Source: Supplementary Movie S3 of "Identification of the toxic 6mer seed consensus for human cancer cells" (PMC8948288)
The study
The authors ask how the 6mer seed (positions 2-7 of the guide strand) of a short interfering RNA affects human and mouse cancer cells. They put different seeds into the same siRNA backbone, transfect cell lines, and follow growth, viability, morphology and gene expression.

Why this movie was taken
It is one of three matching movies of HeyA8 human ovarian cancer cells transfected with 10 nM siRNA: control siNT1 (S1), siGGCAGU (S2) or siGGGGGC (S3, this file). The passenger strand of siGGGGGC is chemically modified so that it is not loaded into the silencing complex. It is a single panel of grey, label-free transmitted-light images (the paper calls its matching stills phase contrast), with no fluorescent marker. The paper's growth experiments used an IncuCyte live-cell imager. The printed clock runs from day 1, 8:14 to day 6, 0:14; its zero point is not stated. Frames seem to be about 4 h apart, estimated from the clock and frame count. Scale bar 300 µm; field 1.70 x 1.27 mm.

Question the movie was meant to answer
How do the number, shape and visible internal appearance of the cells change, if at all, over several days after transfection with this siRNA?

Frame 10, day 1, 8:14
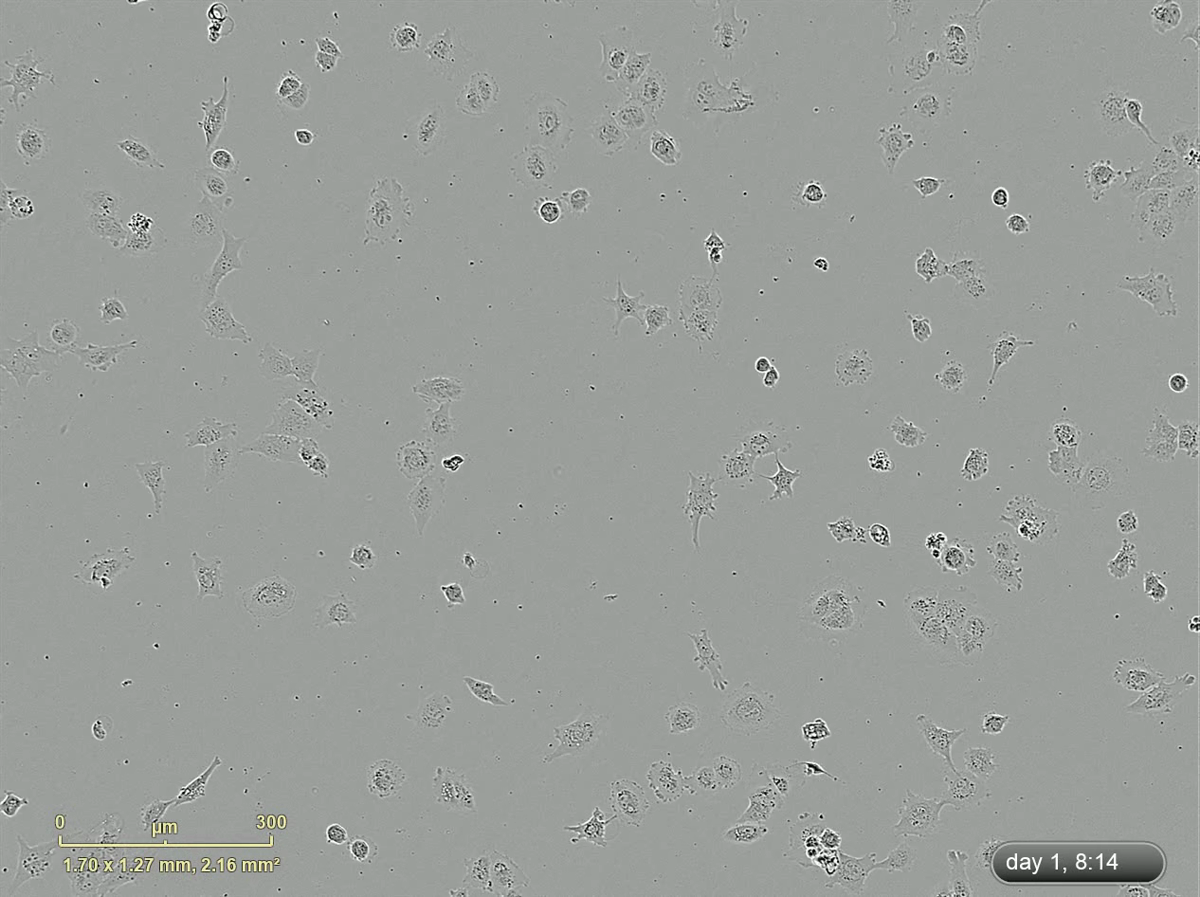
These are HeyA8 ovarian cancer cells, an adherent line that normally attaches, spreads on actin-driven protrusions, crawls, rounds up to divide and fills the dish within days. The transfected siRNA's guide strand loads into Argonaute, and its positions 2-7 can pair with short matches in the 3′UTRs of many mRNAs, repressing them as a microRNA would. Because the modified passenger strand should stay out of the complex, the experiment tests mainly the GGGGGC guide seed. In a screen of all 6mer seeds in HeyA8 and three other lines, the most toxic were G-rich and acted on survival genes with C-rich 3′UTRs (PMC6206098); whether cells die here is what the coming days should show.

The population is sparse, with single cells and small islands separated by bare substrate, and it already lags: cells occupy about 19% of the field, against about 44% in the siNT1 movie at the same clock time. Many cells are attached and spread, some broad and thin with a visible nuclear region, others polygonal or drawn into spindles and stars. Others are compact and rounded, which could mean mitosis or early detachment. A few knobbly, high-contrast clusters look like dying cells, perhaps from plating or transfection stress. Many cells look granular, but so do siNT1 cells, so granules are not a sign of the seed.

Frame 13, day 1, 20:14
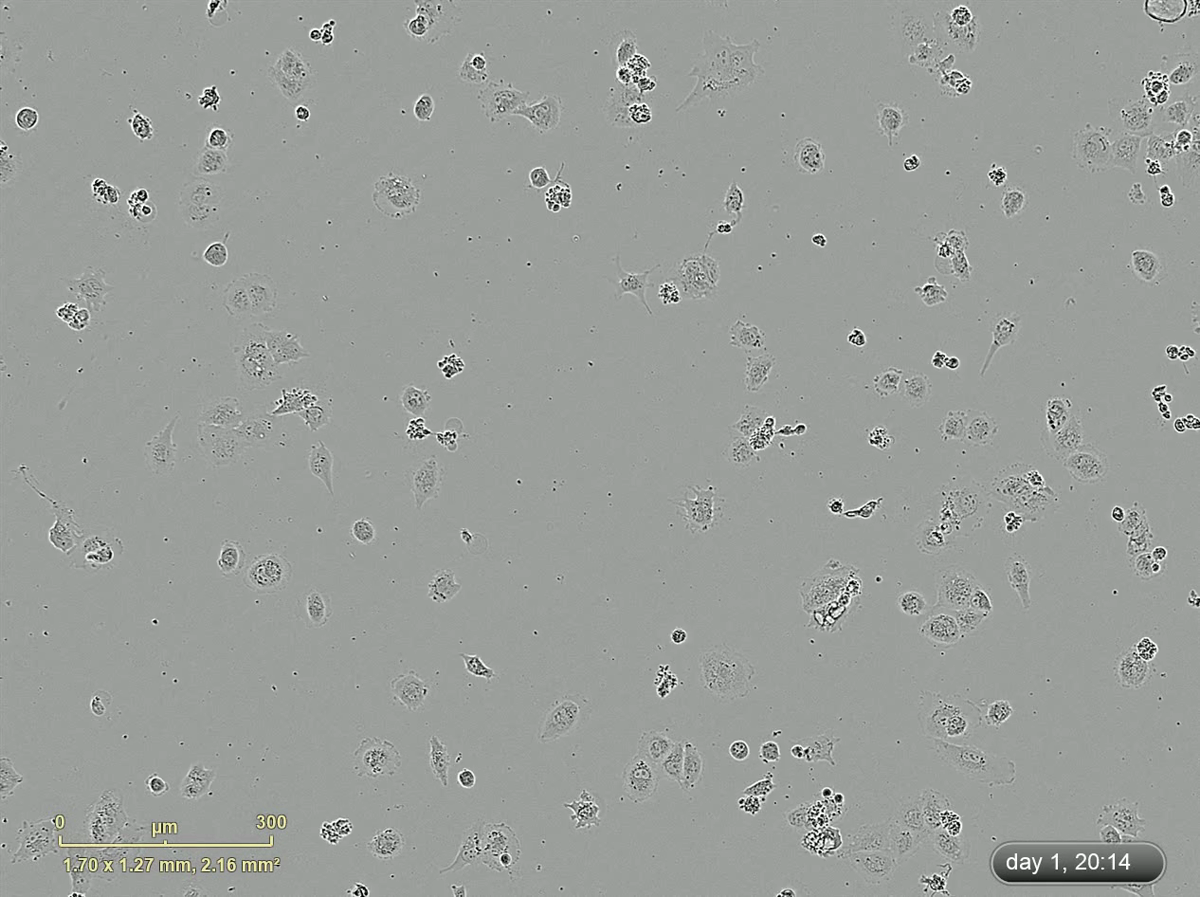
Death is now offsetting whatever division is taking place. Over 12 h, a large part of a typical cell cycle for a fast-growing line like this, the area occupied by cells has stayed near 19% of the field, while siNT1 cells over the same hours spread from about 44% to 58%. Several spread or spindle cells have given way to small, knobbly, refractile clusters. Such fragmentation suggests apoptosis: in other cells, caspases cleave ROCK1, and the resulting actomyosin contraction drives blebbing and breakup into apoptotic bodies (PMC11139034). Without a caspase or membrane-integrity marker, that remains an inference.

The cells do not die in step. One tailed cell keeps its long process throughout, and islands of flat cells stay attached. This staggered loss would fit repressed survival proteins running down at different rates; plain transfection stress is a weaker explanation, because siNT1 cells keep growing.

Some fragments lie against living neighbours. The coarse refractile bodies along the edge of one large flat cell have another source: a compact cell spread, filled with large, bright vacuoles and crawled up against it, so they are vacuoles of this neighbour, probably swollen endosomes or macropinosomes.

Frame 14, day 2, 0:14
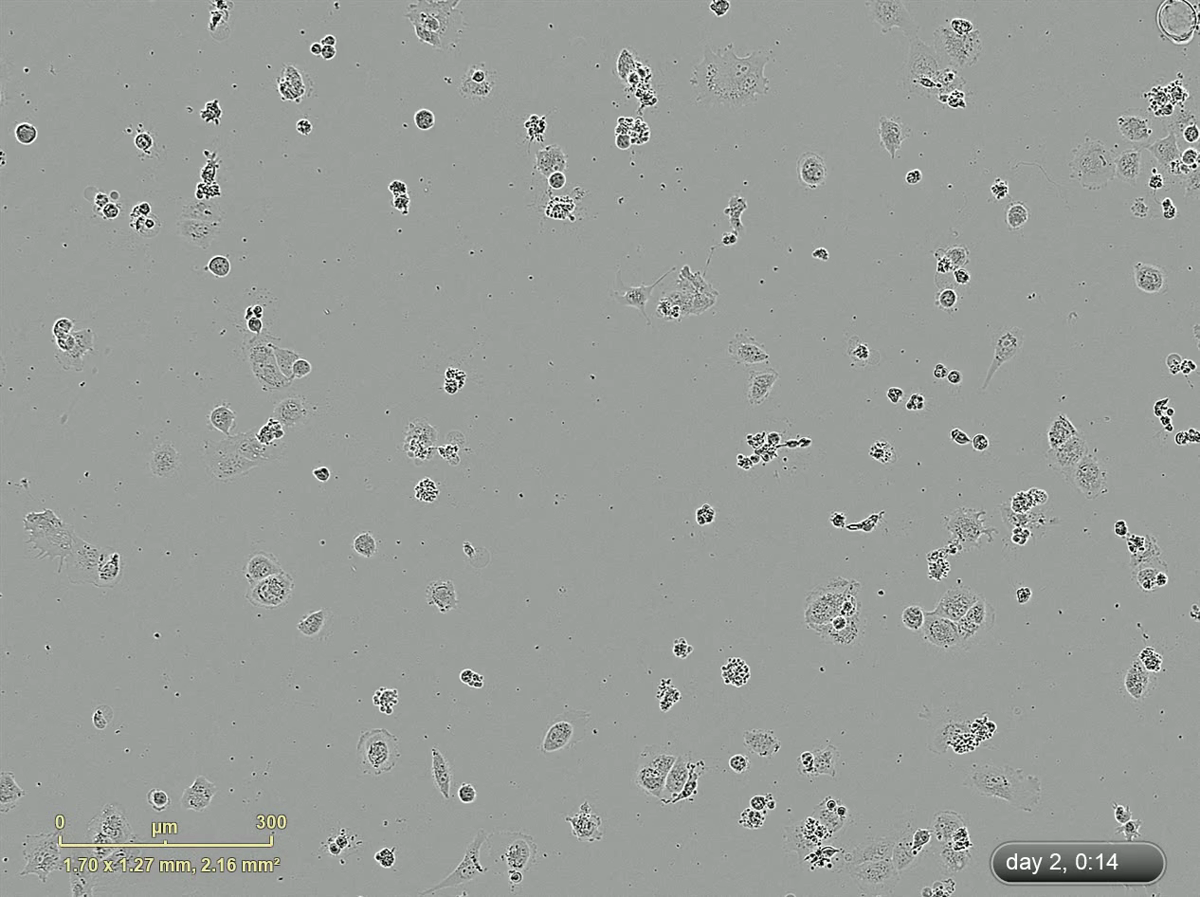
Death is now outpacing replacement. Within 4 h, several cells that were attached and spread have become compact, knobbly bodies. These include a spindle cell, a broad thin cell and two pairs of flat neighbours. Speckled clumps and thin flat remnants mark other collapses. The spread-to-fragmented change in one interval fits apoptotic contraction better than mitotic rounding, which would leave a smooth sphere followed by two daughters. Each collapse is abrupt, although onset is scattered. Partners in the two pairs condense together; if they are sisters, similar inherited levels of survival proteins could explain it, as seen in other cell lines.

Survivors still remodel their cytoskeleton: one cell has replaced its long process with a broad, spiky-edged sheet, and another has drawn in its tail and spread into a fan.

The vacuolated cell beside the large flat cell has lost its bright vacuoles within 4 h but is still spread and granular, so vacuolation can be reversible here, probably by fusion with the surface or shrinkage. Two compact round bodies lie at the border between the two cells; whether they are remains of a third cell is unresolved.

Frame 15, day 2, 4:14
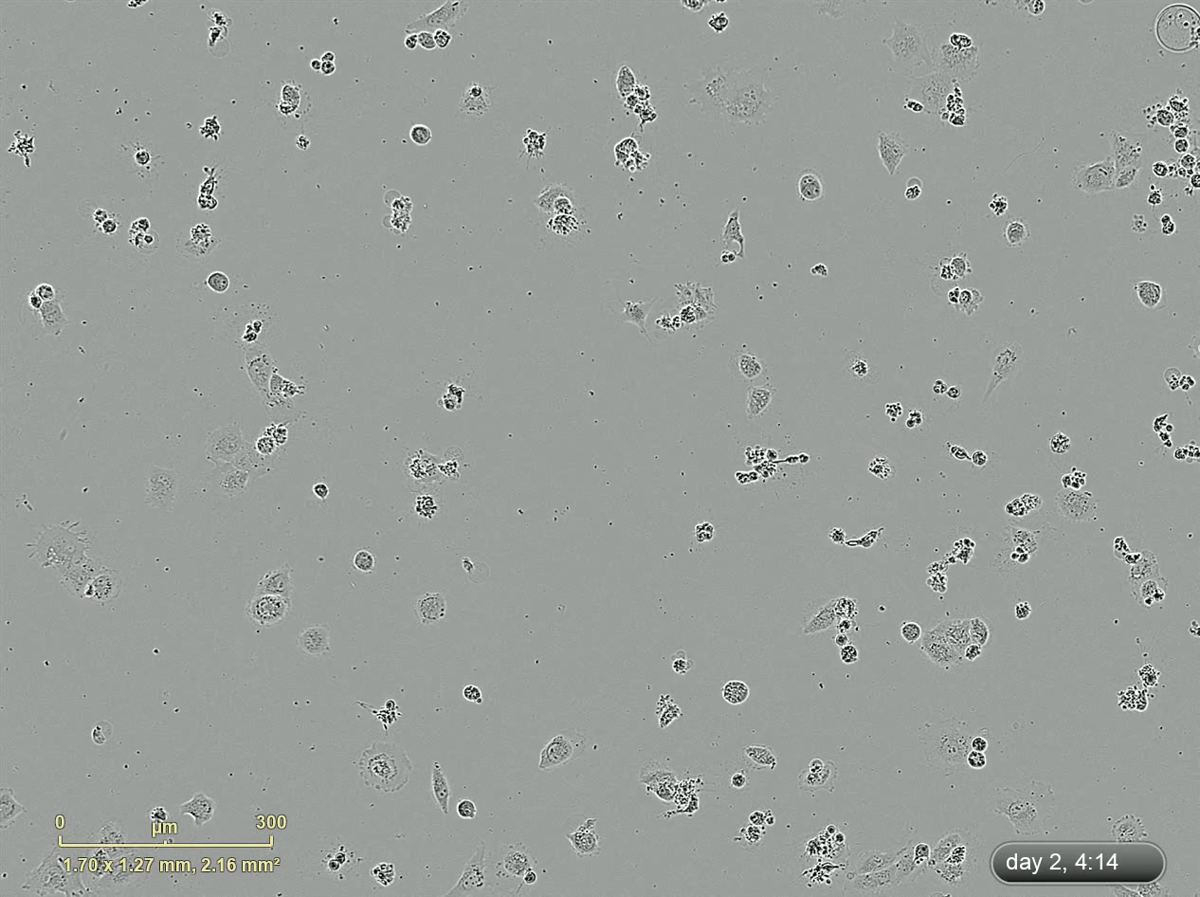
Death continues, and it now often splits neighbours. In one column of three attached cells, one has become a granular ball and another a knobbly cluster, while the third remains flat. A spiky, star-shaped cell and a flat cell beside an older corpse have also become clusters of bodies. The matched collapses seen earlier are therefore not the rule: cells sharing the same medium reach their death thresholds separately, probably because siRNA dose and survival-protein levels vary.

Not every knobbly shape is final. One knobbly, elongated cell now looks spread with a tapered tail, suggesting that blebbing or retraction can reverse, although a hidden neighbour spreading could look the same. One knobbly cluster now has a single rounded outline, from bleb retraction or late swelling.

The large flat cell and its once-vacuolated neighbour have been replaced by one narrow, spread cell and a chain of dense round bodies. One of the pair has therefore probably died soon after the vacuoles emptied, so clearing them did not mean rescue.

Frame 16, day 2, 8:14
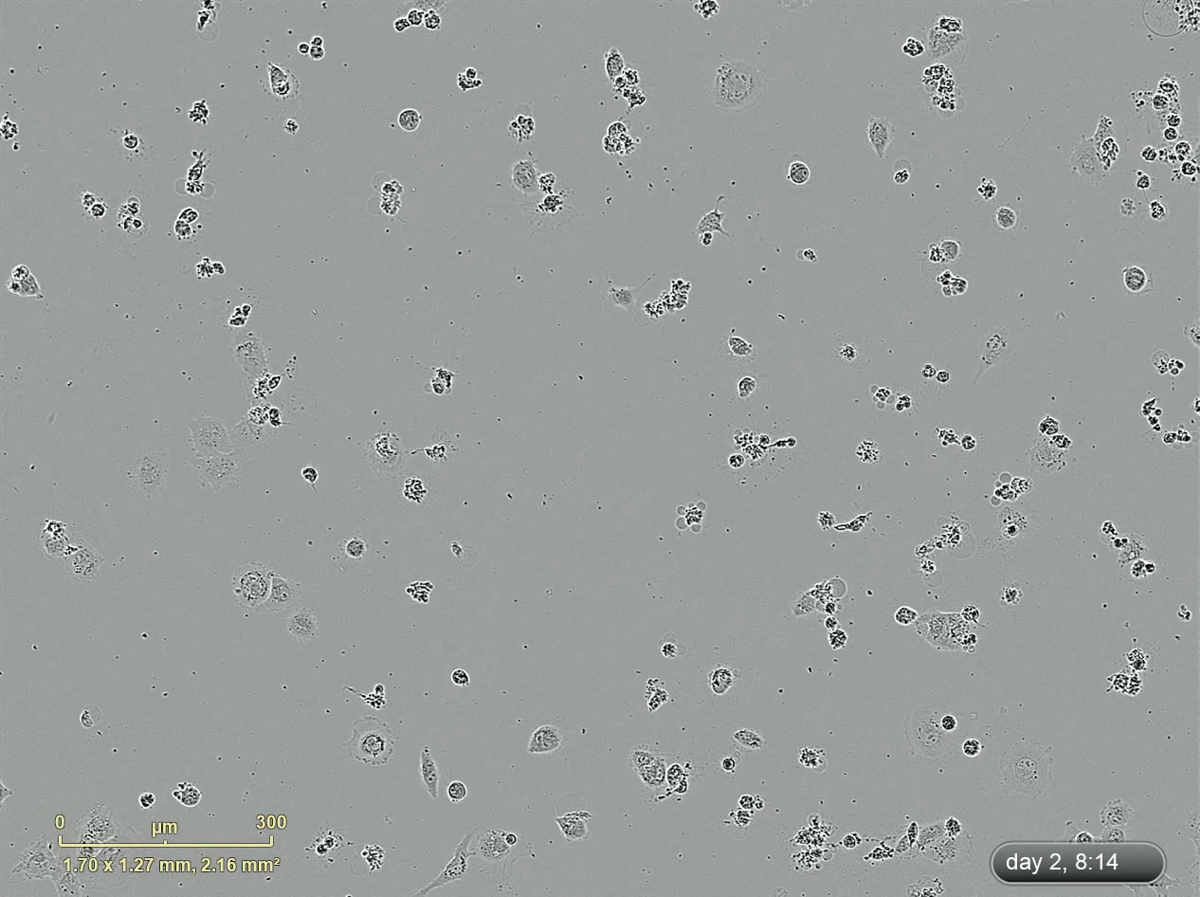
Corpses are now passing from apoptosis-like breakup to what is probably secondary necrosis. Beside several granular clusters, smooth, pale balloons have appeared that were absent or much smaller 4 h ago. A few corpses already carried such balloons, so this late stage is spreading, not starting. With no professional phagocytes in the dish to clear them, dead cells go on to swell; in other cells, caspase-3 can drive this step by cutting DFNA5 into a fragment that attacks the plasma membrane (PMC5216131), but whether that happens here is unknown. A leakage dye would be needed to confirm rupture.

New deaths continue: a broad, spiky-edged cell and a star-shaped cell have condensed into knobbly clusters, so active spreading did not guarantee survival. In one flat island, a member has rounded up with a thin trailing fibre while its neighbours stay attached.

Survivors still remodel: one cell has sent out thin processes, while a very flat cell has smoothed its ragged rim. Two round bodies touching that cell have separated, suggesting loosely attached dying cells rather than engulfed remains. No division is evident.

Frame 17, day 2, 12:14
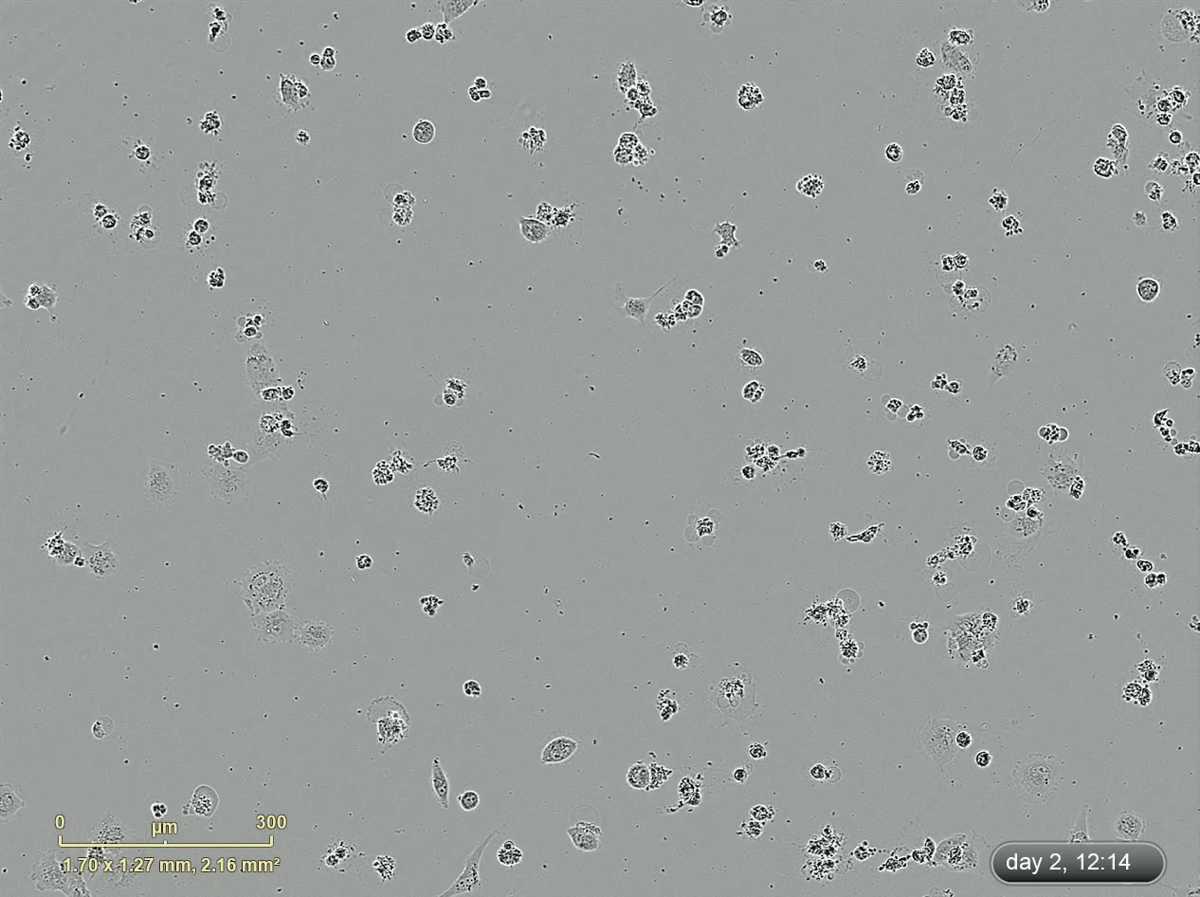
Death is reaching cells that had been firmly spread. A very broad, thin cell has shrunk into a single knobbly cluster within 4 h, and two neighbours in flat islands have condensed while the cell beside each stays flat. The large polygonal cell carrying round bodies has lost its smooth edge and is now a ragged, speckled patch, so its adhesions and cortex have probably failed.

Two smooth, rounded cells have broken into clusters of bodies without producing visible daughters. Rounding can therefore precede fragmentation here, either as detachment or as death in stalled mitosis. Two others stay round throughout, longer than an ordinary mitosis usually lasts; a chromatin marker would be needed to tell these apart.

Pale balloons beside older corpses have enlarged or faded, supporting progressive membrane swelling. Bodies resting on one flat cell have moved off it, which again argues against engulfment. Spindle cells and several very flat cells persist, and one compact cell has apparently respread, but no division is visible.

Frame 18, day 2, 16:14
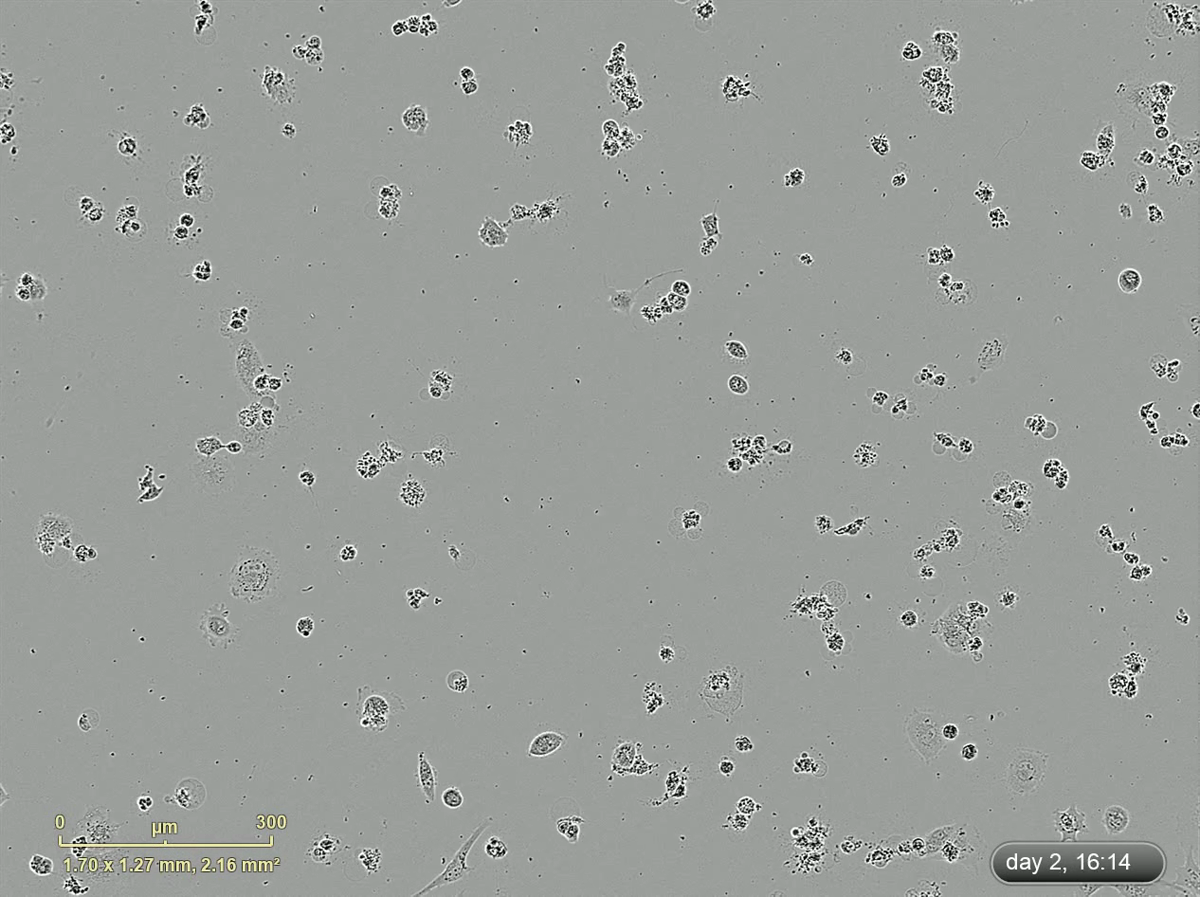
Death keeps thinning the attached survivors, but migration now also breaks up an island. In one trio of flat cells, one stays put, one condenses into a small knobbly cluster, and the third seems to have crawled some 60 µm away, ending with a spiky, radial rim. That survivor still turns over adhesions and actin protrusions, although identity across a 4 h gap is inferred. Elsewhere, a lone flat cell, one beside an older corpse and others in an island have collapsed.

Two more smooth, round cells have become knobbly without visible daughters, again suggesting that rounding often leads to death here. Another has stayed round for another interval, so arrest or detachment remains possible. Conversely, one lobed body is now a smooth oval, from bleb retraction or late swelling.

Balloons beside several corpses have grown, consistent with continuing secondary necrosis. Spindles and a cell with a long process persist, so susceptibility or timing still varies. No division is evident.

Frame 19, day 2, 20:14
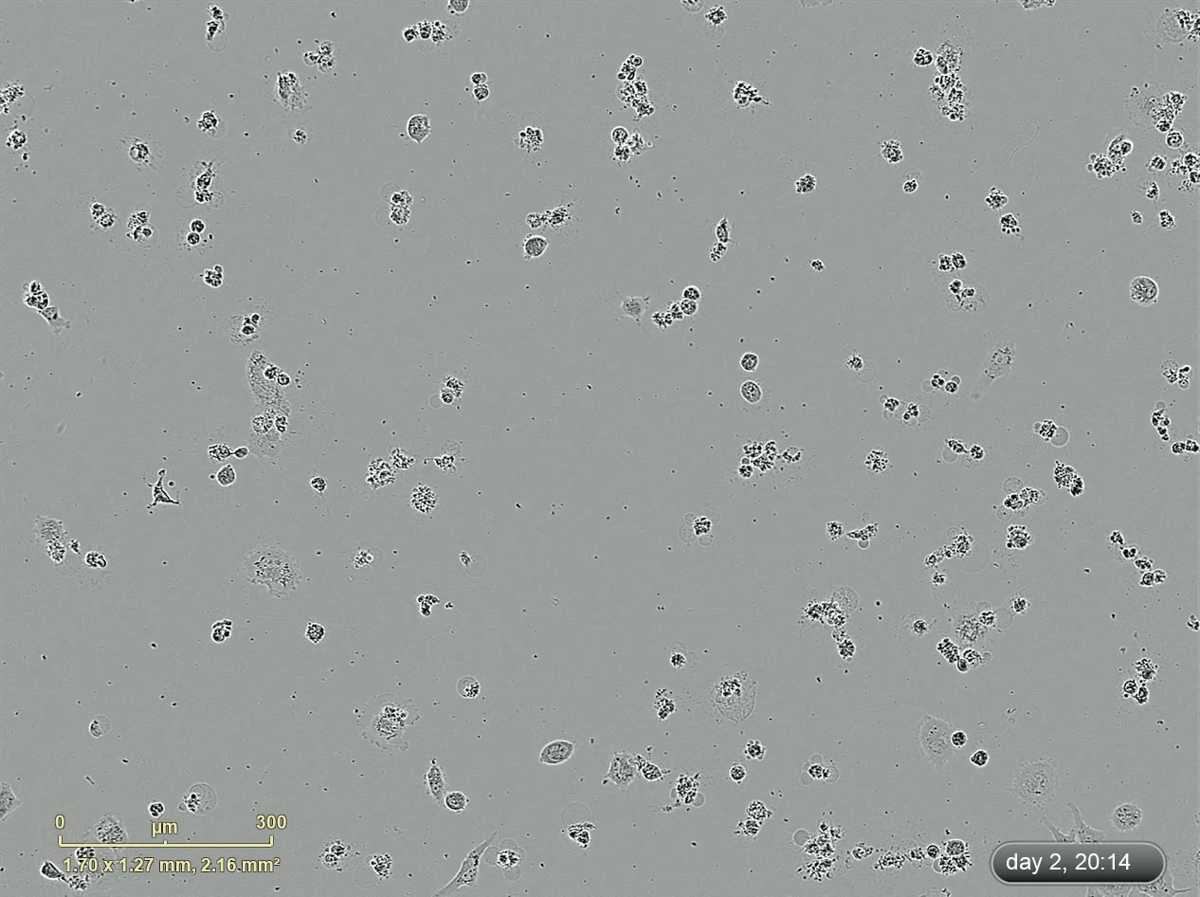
Death continues, and the spiky cell that apparently crawled out of the flat trio has now probably joined it, with a knobbly cluster in its place. Recent motility therefore gave at most a few hours' grace. Two broad, granular cells or patches among older corpses have also contracted, one into a compact cluster. If alive beforehand, they fit cortical contraction after adhesions fail; if not, their remains simply broke up.

Rounding is still a frequent step: a very faint, flat cell is now a compact sphere, and a star-shaped cell has apparently done the same. One of two neighbouring round cells has become coarsely knobbly while the other stays smooth, with no daughters visible, so detachment or stalled mitosis remains possible.

Survivors still remodel adhesions and cytoskeleton. One cell has lost its long process yet stays spread, and a star-shaped cell has apparently extended long arms. Several pale balloons have enlarged or thinned, consistent with continuing membrane failure. No division is evident, so losses are not visibly replaced.

